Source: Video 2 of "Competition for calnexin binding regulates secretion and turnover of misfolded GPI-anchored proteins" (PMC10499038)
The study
The authors use cultured mammalian cells to ask what controls how misfolded GPI-anchored proteins leave the endoplasmic reticulum and are turned over. Their main model is YFP-PrP*, a YFP-tagged misfolding mutant of prion protein (C179A).

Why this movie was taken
It shows live normal rat kidney (NRK) cells with no added stress treatment. Left column: a cell stably expressing YFP-PrP* and the lysosome marker Lamp1-mCherry. Right column: a cell with Lamp1-mCherry only (YFP panel labelled "untransfected"), as control. Rows from top: YFP-PrP* (green), Alexa Fluor 647-conjugated anti-GFP antibody (white), Lamp1-mCherry (red), merge. The antibody, used here against the YFP tag, and 250 nM bafilomycin A1, which blocks lysosomal degradation, were added to the medium at time 0. Spinning disk confocal, one frame every 30 min; the printed clock runs from 0.0 to 12.5 h (the caption says 10 h). Scale bar 10 µm.

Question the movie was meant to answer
Does antibody signal appear in either cell over time, and if so when and where relative to the YFP-PrP* and Lamp1-mCherry signals?

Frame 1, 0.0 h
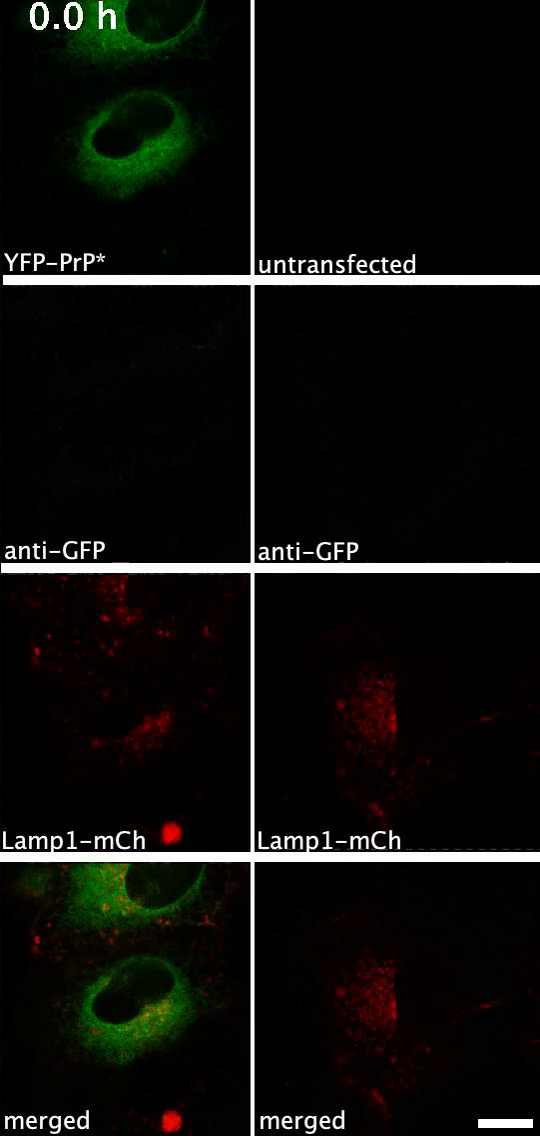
Misfolded YFP-PrP* is sitting mainly in the endoplasmic reticulum of the expressing NRK cells: it outlines the nuclear envelope, which is continuous with the ER, and spreads through the surrounding cytoplasm, with no obvious outline at the cell edge. The C179A mutation removes a cysteine of prion protein's single disulfide bond, so the protein cannot fold normally. From other work, misfolded GPI-anchored proteins are poor substrates for ER-associated degradation; under acute ER stress they leave through the Golgi, pass briefly over the plasma membrane and are endocytosed to lysosomes (PMC4121523). Related cells expressing GFP-PrP* use this route about six times more slowly without stress (PMC6541436). Whether it can be seen in unstressed NRK cells is what is being probed.

The YFP tag faces the ER lumen, so it would face the medium at the surface. Antibody cannot cross intact membranes and should tag only molecules that get there; bafilomycin, by blocking lysosomal acidification and proteolysis, should let delivered cargo accumulate. The Lamp1-only cell controls for nonspecific antibody uptake.

Lamp1-mCherry marks puncta clustered beside the nucleus in both columns. Some overlap YFP-PrP* there, which could be ER lying among lysosomes, a Golgi pool or protein already delivered. Antibody is only just detectable: very faint dots and a thin line at the margins of the expressing cells, away from the bright ER, and none on the Lamp1-only cell. A sparse YFP-PrP* pool is therefore probably already exposed at the surface.

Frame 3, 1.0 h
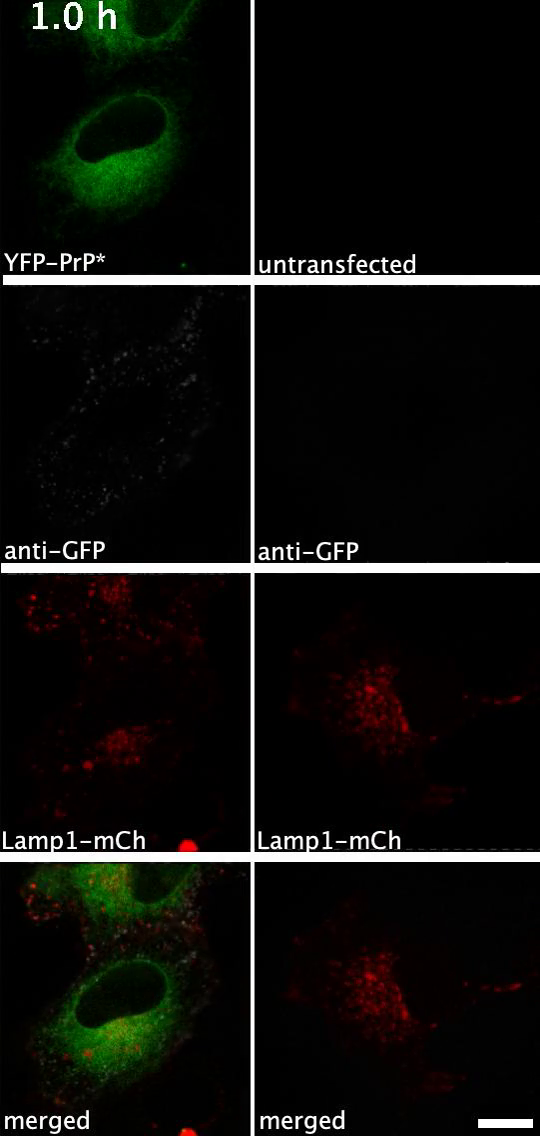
A small fraction of misfolded YFP-PrP* is exposed to the medium even without added stress. Antibody puncta dot the outer margin of the expressing cell by 0.5 h, and by 1.0 h they lie along the margin and also further inward in the cytoplasm, with similar puncta on the neighbouring expressing cell. The Lamp1-only cell stays blank, so binding to YFP-PrP*, rather than bulk fluid uptake, best explains the signal.

The discrete dots, instead of a smooth outline, suggest surface clusters or early endocytic vesicles; the bivalent antibody could itself promote clustering and uptake. Few coincide with Lamp1-mCherry, and the juxtanuclear lysosome cluster has little antibody, so captured molecules have probably not reached most lysosomes.

The nuclear envelope and reticular YFP-PrP* look much the same, so the ER still holds most of the protein. A sparse surface pool present before antibody addition could account for these first dots; continued accumulation would argue for ongoing export.

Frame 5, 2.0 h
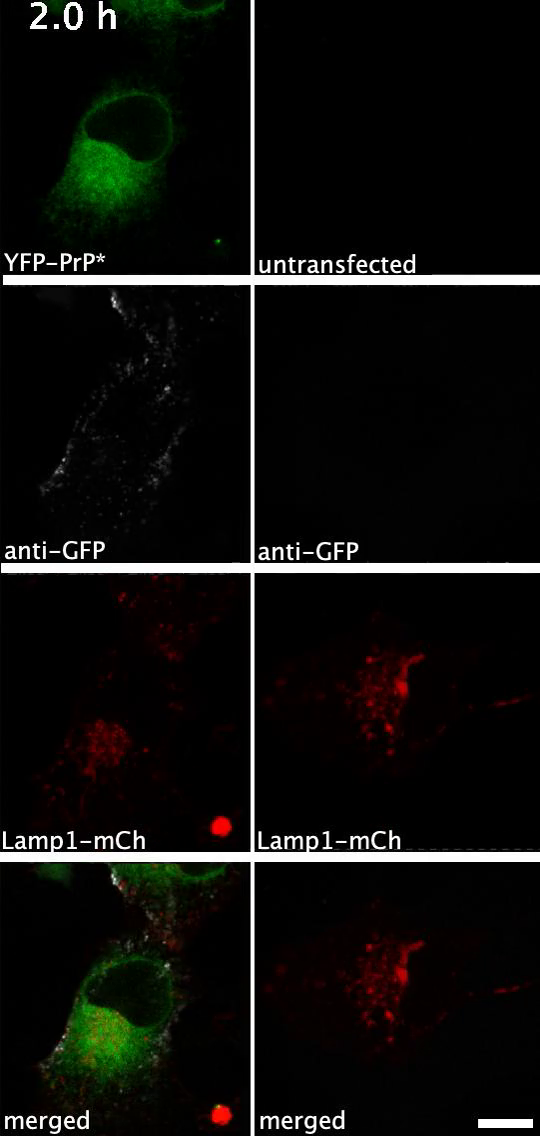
The expressing cells keep capturing antibody: the puncta brighten between 1.0 and 2.0 h and gather into patches along the cell margins, while the Lamp1-only cell stays blank. Continued arrival of YFP-PrP* at the surface would explain this, but slow antibody binding to a pre-existing surface pool is not yet ruled out. The cell also narrows and its nucleus changes shape, so the brightest patches, which lie on its smoothed side edge and on the neighbour's edge, may partly reflect membrane bunching up as those edges pull in.

The captured molecules remain mostly peripheral. The juxtanuclear Lamp1-mCherry cluster, now compact against the nuclear indentation, still has almost no antibody, so transfer to these lysosomes is evidently slow; antibody-bound clusters are probably lingering at the surface or in early endosomes. The ER and nuclear-envelope pool shows no clear loss, consistent with only a small fraction escaping at a time.

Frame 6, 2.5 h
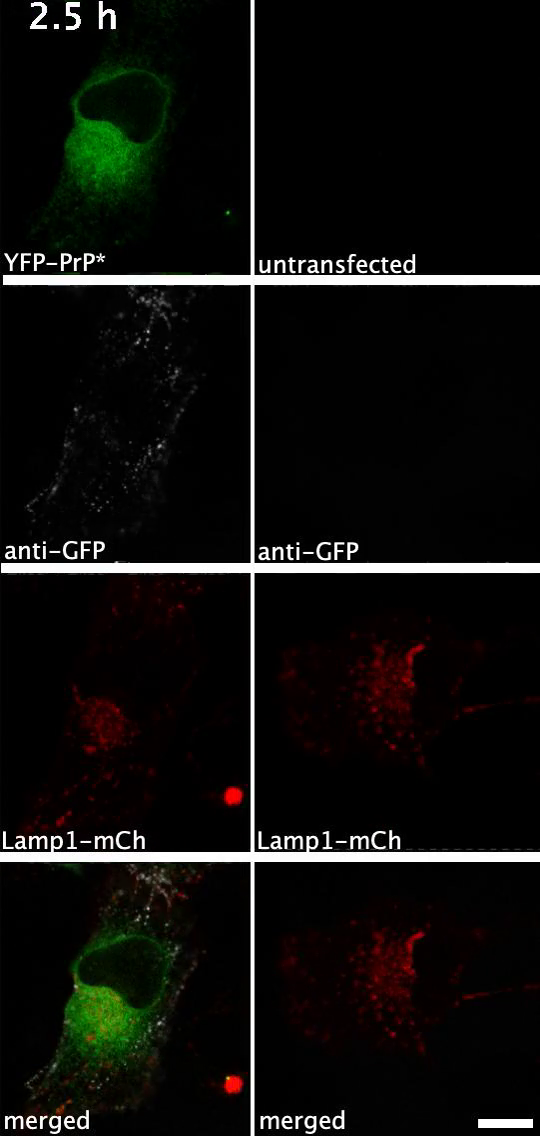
The expressing cells keep capturing antibody as they move: total signal rises by about a fifth this half hour, a modest gain that focus changes could contribute to. The bright patch on the smoothed side edge breaks up into separate puncta as that margin changes shape, which favours membrane bunching as part of the 2.0 h local brightening and weakens that patch as evidence for fresh export.

The neighbour's nucleus and dense ER leave the field, and its brightest edge patch is no longer seen. Between the cells, antibody now marks fine, branching, beaded threads. These are probably retraction fibres or thin membrane folds left as the neighbour withdrew, which would place some captured protein still at the cell surface; tubular endosomes are an alternative.

Lamp1-mCherry puncta are now more evident in the peripheral cytoplasm away from the nucleus, but most remain separate from antibody, and the juxtanuclear cluster carries only a few faint antibody puncta. Lysosomal delivery therefore remains minor. The ER pool persists and the Lamp1-only cell stays blank.

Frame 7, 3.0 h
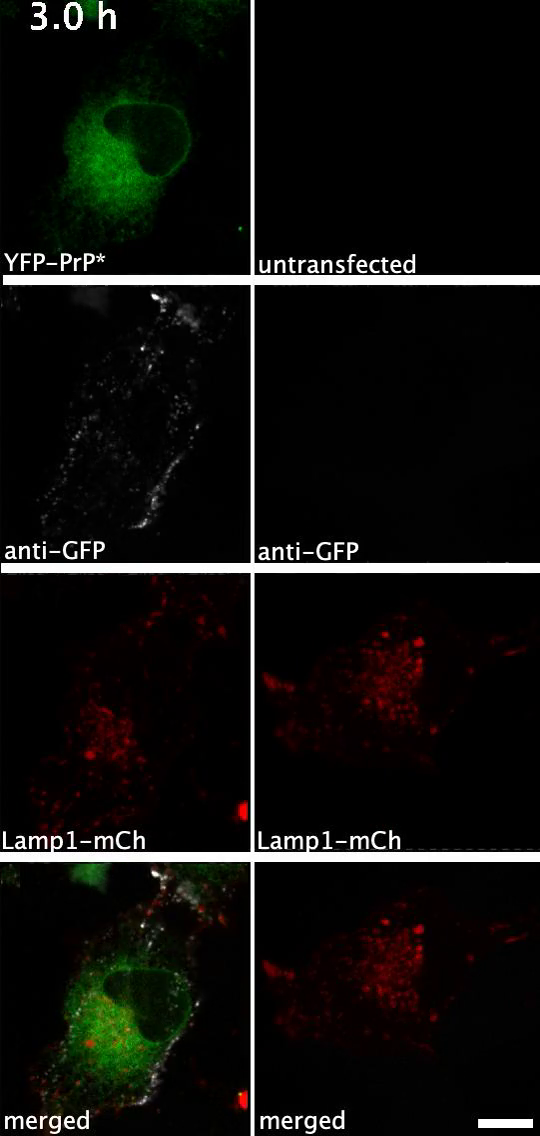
The expressing cell is still holding captured YFP-PrP* mainly at its periphery while total capture climbs by nearly a third. Antibody now runs as a nearly continuous bright line along the lower part of the margin beside the nucleus, as expected if much of it remains on or just beneath the plasma membrane. New export would explain the higher total, but the cell has changed shape and its nucleus has shifted, so membrane folding along that edge could also concentrate the signal into the imaged plane. A few puncta overlie the nucleus, probably on plasma membrane above or below it.

The branching threads toward the neighbour are largely replaced by bright clumps, which fits retraction fibres or folds collapsing better than stable tubular endosomes. Diffuse antibody there, and over a hazy YFP-positive body nearby, may be out-of-focus or damaged cell material, so it is weak evidence of trafficking.

The juxtanuclear lysosomes have loosened into more distinct Lamp1-mCherry puncta. Dim antibody puncta now dot this region, far weaker than at the edge, and could be early endosomal arrivals or dots on the overlying surface. The ER pool is more spread out, without clear loss. The Lamp1-only cell also rearranges its lysosomes but stays blank for antibody.

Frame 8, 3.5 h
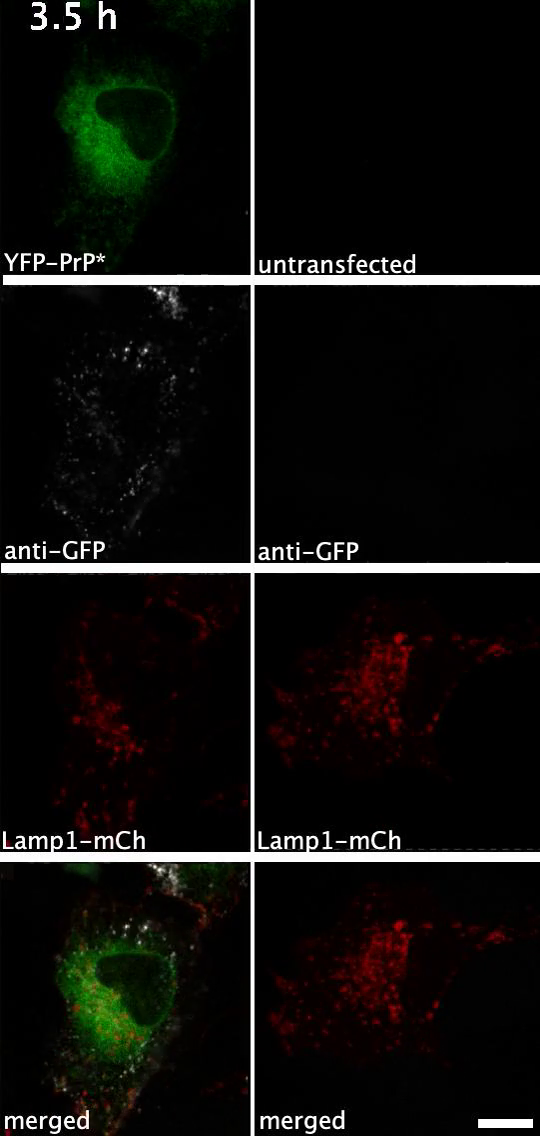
Captured YFP-PrP* is now less confined to the cell edge, and a dim part of it follows the lysosomes beside the nucleus, an early hint of uptake. The Lamp1-mCherry lysosomes have spread into a looser band, and a faint band of antibody puncta lies over the same stretch of ER-rich cytoplasm, several times stronger than the antibody over the nucleus. Surface dots alone would be expected over both, so some of these are probably endosomes moving inward. Few puncta coincide with individual Lamp1-mCherry structures beyond what crowding would give, so lysosomal delivery is not shown.

The continuous antibody line on the margin beside the nucleus has given way to scattered puncta and a faint blurred band. Endocytosis could clear it, but unfolding of the membrane or that edge moving out of focus would do the same. Brighter puncta gather between the nucleus and the margin facing the neighbour. On the neighbour, antibody forms a bright mottled patch, while Lamp1-mCherry lines a largely separate edge.

The ER and nuclear-envelope pool persists. The Lamp1-only cell redistributes its lysosomes too, yet stays antibody-free, so capture still depends on YFP-PrP*.

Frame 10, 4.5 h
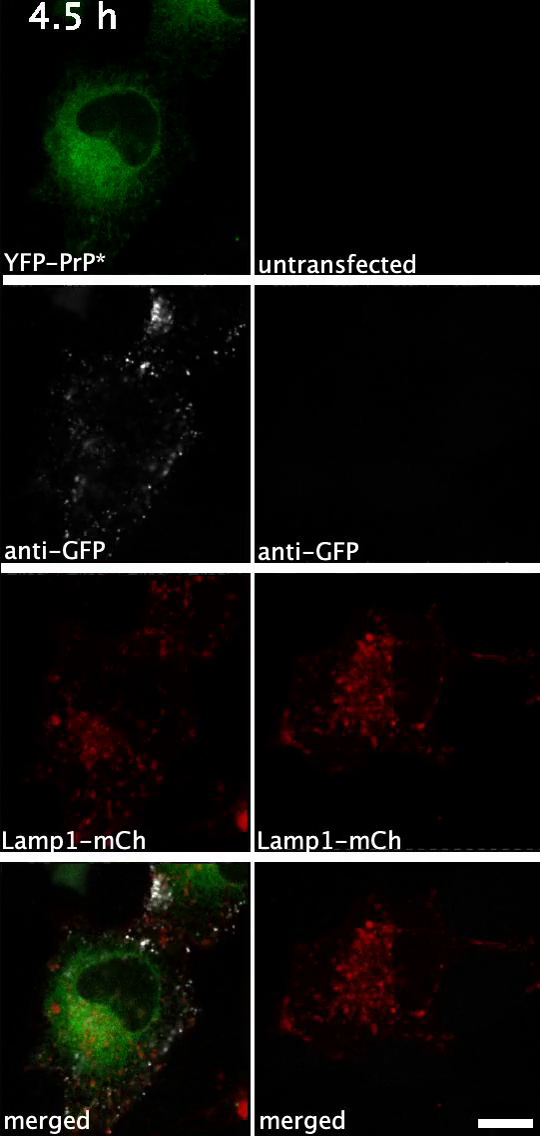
Captured YFP-PrP* is building up in the lysosome-rich region while new capture continues: total antibody in the expressing cells rises by about a third between 3.5 and 4.5 h. Dim antibody puncta at the nuclear indentation strengthen at 4.0 h, and at 4.5 h a hazy group remains there, in the same region as the Lamp1-mCherry cluster. The puncta are probably endosomes converging on the perinuclear area, but overlap with individual Lamp1-mCherry structures is no greater than crowding would give, so fusion with lysosomes is not established, and some signal from the overlying surface remains possible.

Much of the captured protein is still peripheral. As the margin beside the nucleus spreads outward, bright puncta reappear along it, so the fading there at 3.5 h probably owed more to membrane rearrangement or focus than to uptake. The neighbour's ER returns to view, with antibody dotting its edge beside the persistent bright patch; its return accounts for part of the rise, but the main cell's own signal also grows.

The ER pool shows no obvious depletion, and the Lamp1-only cell remains blank.

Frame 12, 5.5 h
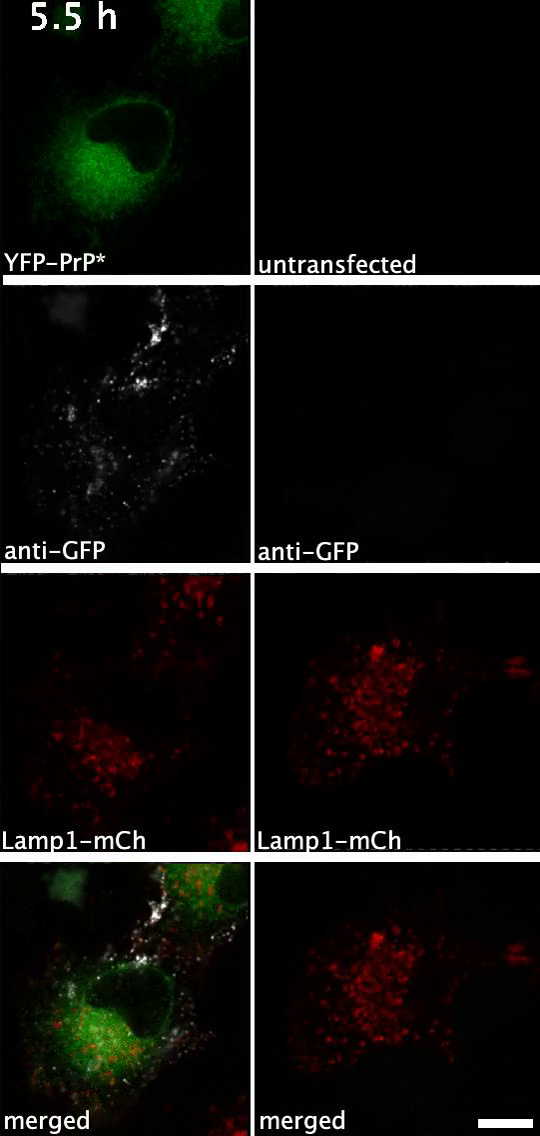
Captured YFP-PrP* is persisting in the lysosome-rich region at the nuclear indentation, which strengthens the case for inward transport. Hazy antibody groups remain there at 5.0 and 5.5 h even as the cell shifts, and the Lamp1-mCherry cluster occupies the same area. Endosomes gathering near the cell centre, or early lysosomal delivery, would explain this. The antibody is still dim and only loosely matches individual Lamp1-mCherry puncta, so fusion is not shown.

The periphery still holds the brightest signal. On the neighbour, the mottled patch narrows into a sharp line along the cell edge by 5.0 h, then becomes a beaded strand reaching toward the main cell. Such rapid reshaping suggests captured protein on folding, retracting plasma membrane more than new export.

YFP-PrP* is denser at the indentation and thinner around the rest of the nucleus, probably because ER has been redistributed; an added Golgi or lysosomal pool is possible. The Lamp1-only cell remains antibody-free.

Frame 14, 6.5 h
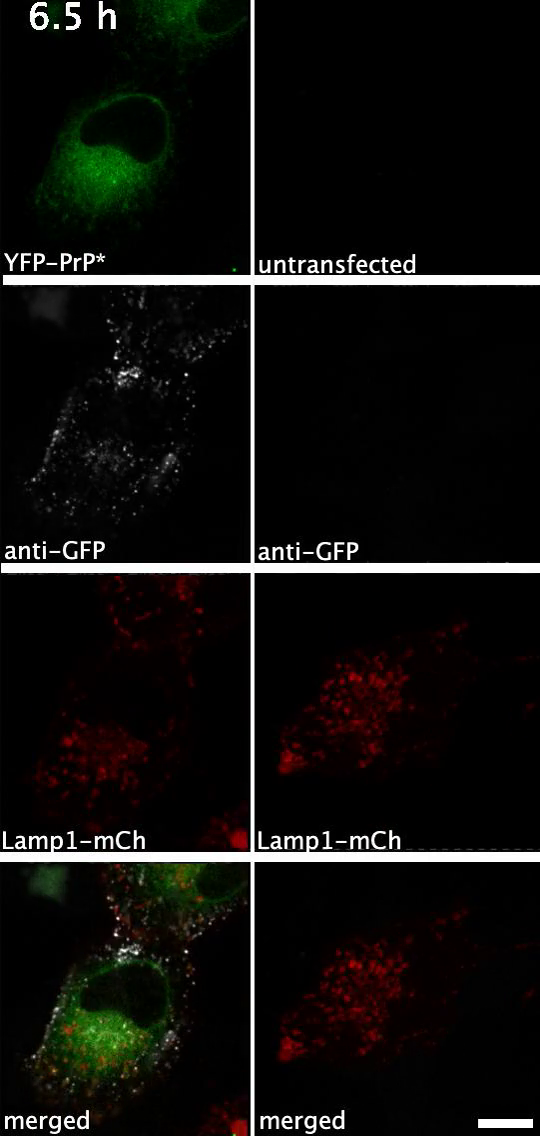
Captured YFP-PrP* is now collecting more distinctly near the cell centre, consistent with endosomes carrying it toward the lysosomes. The dim antibody haze at the nuclear indentation gives way to scattered puncta at 6.0 h and a tighter group at 6.5 h, within the densest YFP-PrP* and among Lamp1-mCherry puncta. Its persistence through repeated shape changes makes a passing surface fold less likely, but individual antibody overlaps are still too few to show lysosomal fusion.

YFP-PrP* itself begins to appear in lysosomes. From 6.0 h small YFP-PrP* puncta outside the dense ER coincide with Lamp1-mCherry about two to three times as often as crowding would give, most with little antibody. Bafilomycin probably lets this cargo survive and its YFP stay bright.

The periphery still holds much of the captured protein. As the main cell's side margin straightens, antibody puncta line up along it, while the neighbour's edge carries a sharp beaded line at 6.0 h that breaks into scattered dots by 6.5 h. Membrane remodelling probably drives both changes, although endocytosis could contribute.

The ER and nuclear envelope remain strongly labelled. The Lamp1-only cell elongates and gathers lysosomes toward one end, yet stays antibody-free.

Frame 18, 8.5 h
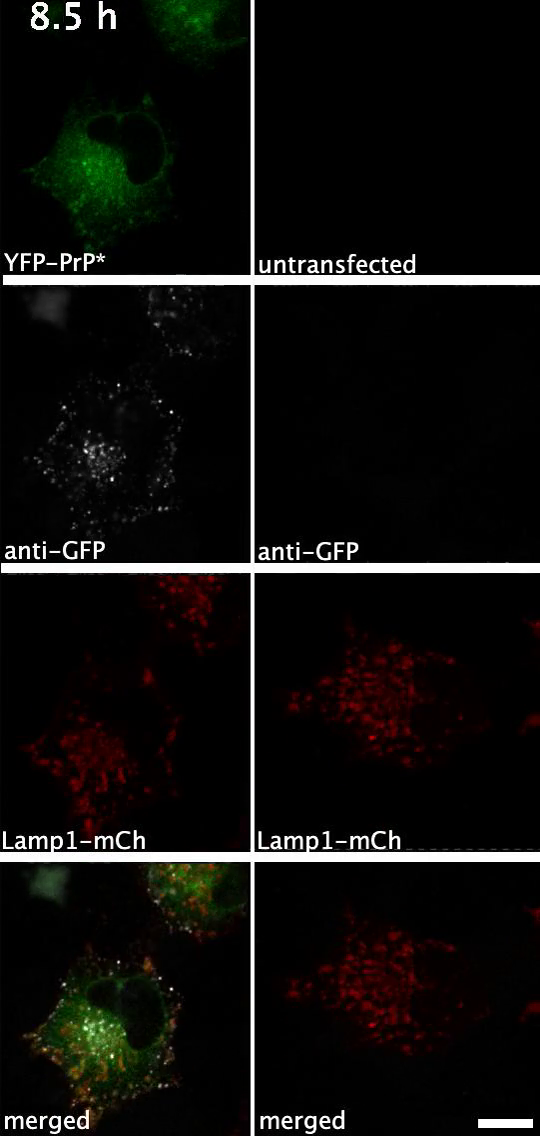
Captured YFP-PrP* is shifting from the cell edge to the cell centre, now the clearest sign of endocytic transport. The antibody puncta at the nuclear indentation brighten by 7.0 h and remain as a compact cluster through 8.5 h, while the patch facing the neighbour disperses and the margins keep mostly scattered dots. The share of the main cell's antibody lying in the dense juxtanuclear zone rises from about a fifth to over a third while its total changes little, so relocation explains this better than new capture. Cell reshaping may contribute to the peripheral loss, but not easily to the lasting central gain.

This cluster lies within the Lamp1-mCherry field, yet many of its brightest puncta still look distinct from Lamp1-mCherry structures. Perinuclear endosomes are therefore as plausible as lysosomes.

YFP-PrP* itself turns more punctate, and more of its peripheral puncta overlap Lamp1-mCherry, often with little antibody. These may be lysosomes retaining undegraded protein because of bafilomycin, which would also protect YFP from acid quenching. The nuclear envelope remains labelled but about a third dimmer; export, bleaching or cell spreading could explain that. The Lamp1-only cell stays antibody-free.

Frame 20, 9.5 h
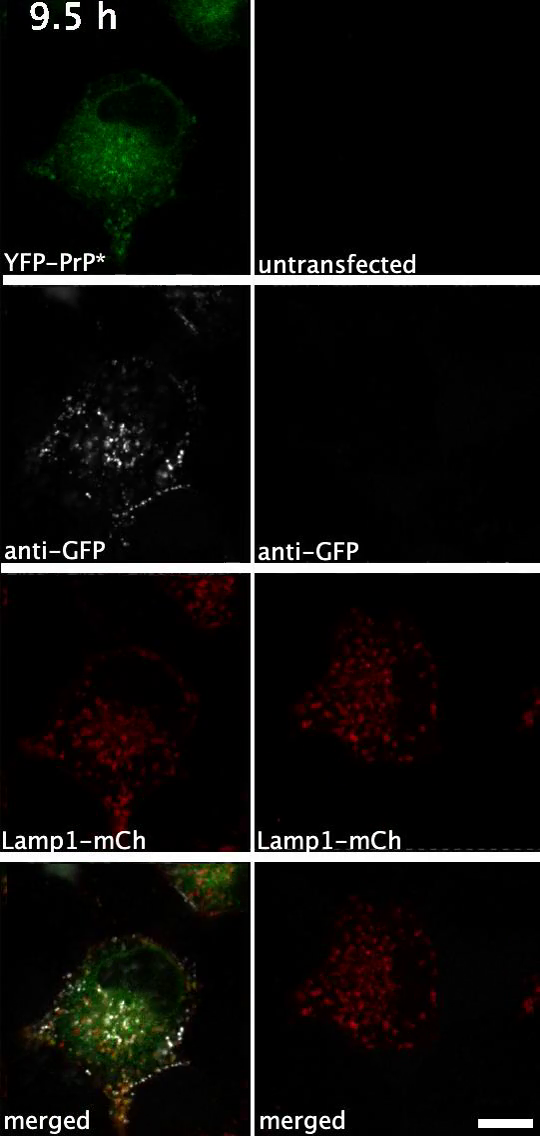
Captured YFP-PrP* now occupies a lasting central pool while a substantial pool remains peripheral. The central antibody puncta brighten and spread through the dense YFP-PrP* and Lamp1-mCherry region, persisting as the cell draws out its narrow tail. Antibody now lies on Lamp1-mCherry somewhat more often than crowding would give, which supports endosomes accumulating near, and beginning to fuse with, lysosomes; but many bright puncta still do not match individual Lamp1-mCherry structures.

The 8.5 h peripheral decline was not lasting depletion: by 9.5 h antibody forms bright clumps on one side and a beaded, concave line running to the tail. As that margin retracts, membrane is probably bunched or left as a retraction fibre, though continued export could add to it.

In the tail, YFP-PrP* overlaps Lamp1-mCherry with little antibody. This strengthens the case for a lysosomal pool that escaped antibody capture, lost its antibody or bypassed the surface. Arrival before labelling is less likely to explain most of it, because clear overlap emerged only after several hours. The nuclear envelope stays labelled and its indentation persists, partly veiled by labelled cytoplasm, so ER protein remains. The Lamp1-only cell rearranges its lysosomes, yet stays antibody-free.

